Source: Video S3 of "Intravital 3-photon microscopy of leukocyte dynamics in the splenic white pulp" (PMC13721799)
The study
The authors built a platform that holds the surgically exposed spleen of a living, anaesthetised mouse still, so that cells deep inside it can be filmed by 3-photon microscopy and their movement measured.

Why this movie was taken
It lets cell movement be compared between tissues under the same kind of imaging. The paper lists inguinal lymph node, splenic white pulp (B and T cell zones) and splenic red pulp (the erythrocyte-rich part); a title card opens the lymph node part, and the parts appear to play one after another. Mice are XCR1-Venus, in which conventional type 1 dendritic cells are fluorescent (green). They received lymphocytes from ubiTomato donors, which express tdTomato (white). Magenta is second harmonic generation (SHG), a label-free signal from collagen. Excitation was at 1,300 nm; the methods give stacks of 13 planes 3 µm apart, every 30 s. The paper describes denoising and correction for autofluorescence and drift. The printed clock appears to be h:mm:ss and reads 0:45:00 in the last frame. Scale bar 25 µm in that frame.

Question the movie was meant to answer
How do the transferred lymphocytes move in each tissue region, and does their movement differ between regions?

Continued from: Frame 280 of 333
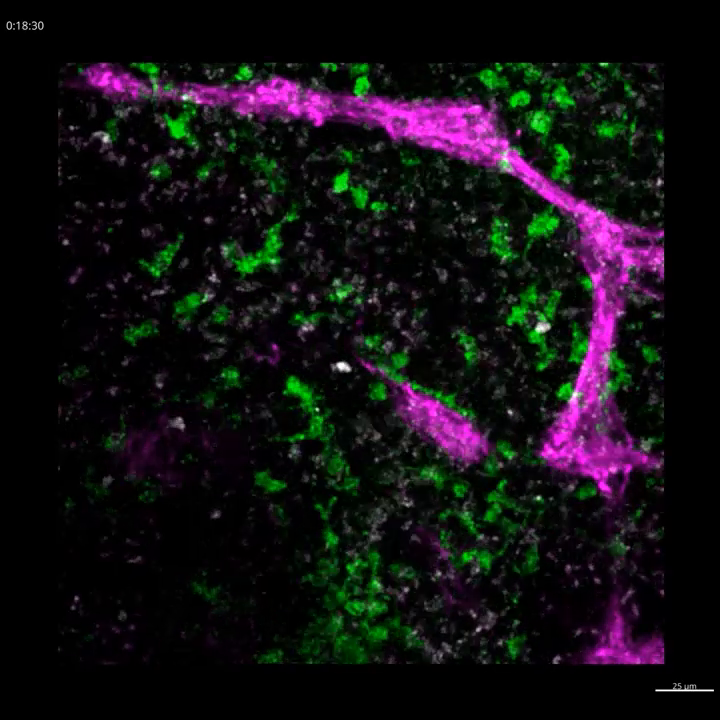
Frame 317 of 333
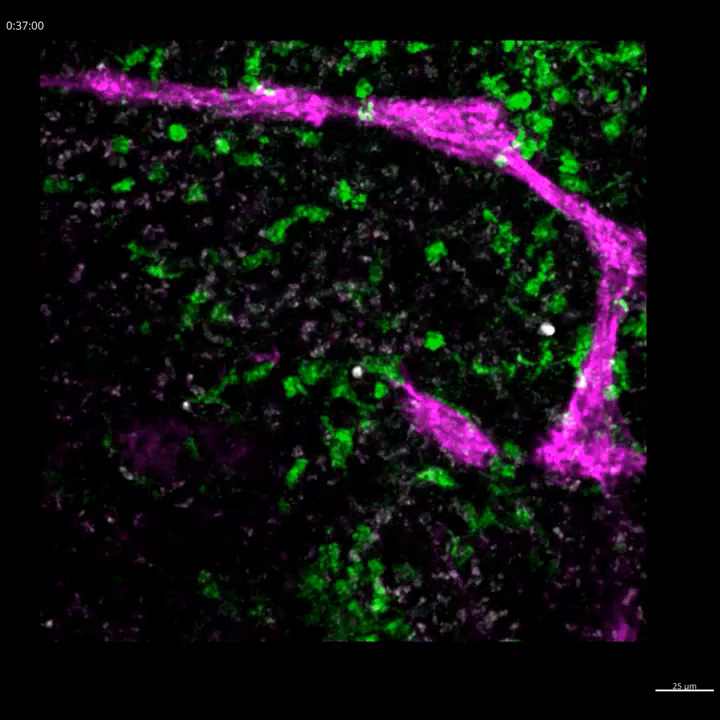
Arrest in the red pulp is not absolute: one lymphocyte starts to crawl while two stay put. The cell by the faint collagen patch elongates and moves about 10 µm between 22 and 28.5 minutes, then is gone at 29, having left or changed depth. The cell by the thin strand stretches out and slides about 3–5 µm along it between 22 and 27 minutes, then rounds up and holds. It was equally round early in the recording, so rounding here seems to be a reversible resting state rather than a progressive loss of polarity. The cell near the trabecula stays within about 2 µm and becomes rounder. Adhesion or weak chemokine drive could cause this; damage is untested, but a cell that can stretch and move again is evidently alive.

Beside the trabecula, the overlapping cDC1 draws back by about 23 minutes, a second process touches the lymphocyte for some minutes more, and by about 34 minutes the lymphocyte sits clear. It stays put all the same, so that contact is probably not what holds it.

More cDC1s appear beyond the trabecula, but its side branches fade too, so a depth shift may explain this better than recruitment. Venus lying over collagen looks the same here as tdTomato, so speckles along the trabecula may simply be cDC1s there, not lymphocyte contacts.

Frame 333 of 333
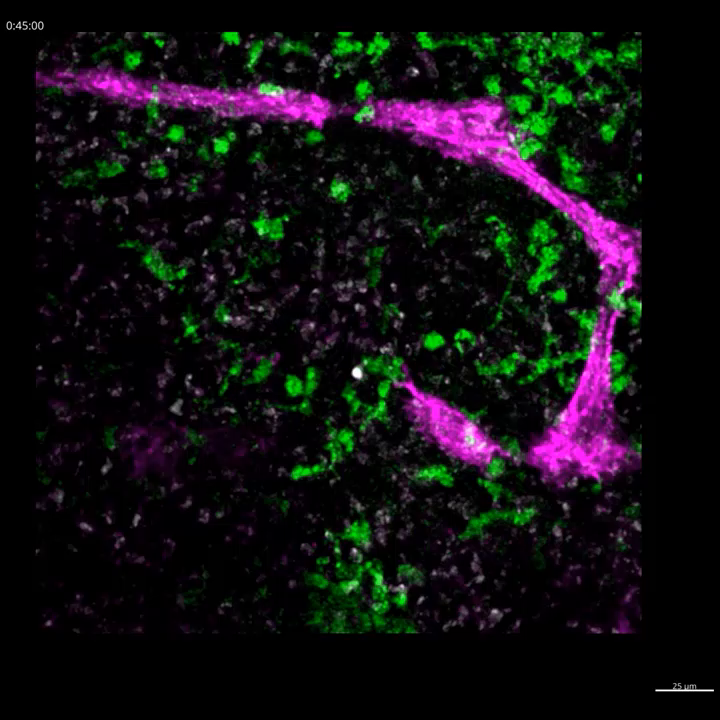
Two red pulp lymphocytes stay arrested almost to the end, but one of them then fades out where it sits. The rounded tdTomato cell by the thin strand holds its place for the full eight minutes. The one near the trabecula stays within about 1 µm until 43.5 minutes, drops to half its brightness within 30 s, and by 45 is a dim trace hardly brighter than the background specks. It does not slide sideways first, so it was not seen to crawl or be carried off; it may have moved out in depth or lost its cytosolic tdTomato by dying. Nearby cDC1s and the trabecula remain visible, so depth drift of the whole tissue is a weak explanation.

The cDC1s remain active: one near the trabecula shows a thin process of roughly 30 µm by 42.5 minutes, while an elongated one farther away becomes more compact. This argues against tissue-wide damage, though an immobile lymphocyte could still be individually unhealthy.

Node and white pulp share stop-and-go crawling at about 4–5 µm/min, while bright objects in the red pulp averaged about 2 and paused in some 60% of steps, about twice as often. Other intravital work also found red pulp T cells mostly rounded and almost stationary (PMC7237890), so arrest is probably normal here, reflecting region-specific stromal, adhesive and chemokine cues. Very few red pulp cells support this.

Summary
Transferred lymphocytes patrol lymphoid organs for antigen, and their movement depends on the tissue around them. In the inguinal node (0–45 min, frames 21–111), they crawled, paused and changed shape among stable collagen strands, with no shared direction, at about 4–5 µm/min in projection; one advanced about 7 µm in 30 s near 45 min. Some cDC1 overlaps lasted only minutes, but one cDC1-dense patch stayed occupied from 36 to 45 min. In white pulp (0–45 min, frames 132–222), the pattern was similar, at about 4 µm/min: two cells ended only 5–6 µm away after four minutes, while another covered about 9 µm in 1.5 min. Up to about five gathered at a cDC1-rich spot from 23 to 38 min. In red pulp (0–45 min, frames 243–333), the few bright cells mostly stayed within about 3 µm. One crawled about 10 µm from 22 to 28.5 min before it was lost, and another faded in place after 43.5 min. The cDC1s reshaped while largely keeping their territories. Fibroblastic stroma and chemokines, both unlabelled, probably sustain crawling in node and white pulp; red pulp may offer adhesion or weaker cues instead.

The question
Partly. Lymphocytes showed undirected, stop-and-go crawling in node (frames 21–111) and white pulp (frames 132–222), pausing in about 25% and 30% of 30-s steps, but mostly arrest in red pulp (frames 243–333), with about 60% pauses. Over two minutes the median displacement was about 4 µm in the first two regions and 1 µm in red pulp. This agrees with other work in which red pulp T cells were almost stationary while T zone cells migrated (PMC7237890). Any difference between node and white pulp is too small to interpret. These are flattened tracks from one recording per region; fast cells are lost early, dim autofluorescent objects may be included, and cells carried quickly by blood would be missed at 30-s intervals. The white pulp zone and lymphocyte type are unmarked, so T and B zones cannot be compared. Three-dimensional tracks from several mice are needed.

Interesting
First, red pulp arrest was reversible for some cells. One lymphocyte held for most of 22 min, then elongated and crawled; another stretched, slid 3–5 µm and rounded again. A third faded in place although nearby cDC1s and trabecula stayed visible, which could be exit in depth or death. The arrest and restart are fairly certain, the causes are not. A viability dye, a blood tracer and integrin blockade would help separate them.

Second, red pulp cDC1s kept reaching out, one with a thin process of about 30 µm by 42.5 min, while a node cDC1, or touching pair, stretched to about 35 µm and shortened by 31.5 min. Local probing could let resident cells sample more passing lymphocytes or antigen. The shape changes are clear, their function is a guess. Sparse labelling and antigen challenge could test it.

Third, lymphocytes gathered at cDC1-rich spots in both node (about nine minutes) and white pulp (about 15 minutes), suggesting stromal crossroads or local chemokine sources. The occupancy is clear, but cells may have exchanged or overlapped in depth, so confidence in the cause is low. Stromal reporters, CCR7-deficient lymphocytes and continuous three-dimensional tracks would test this.

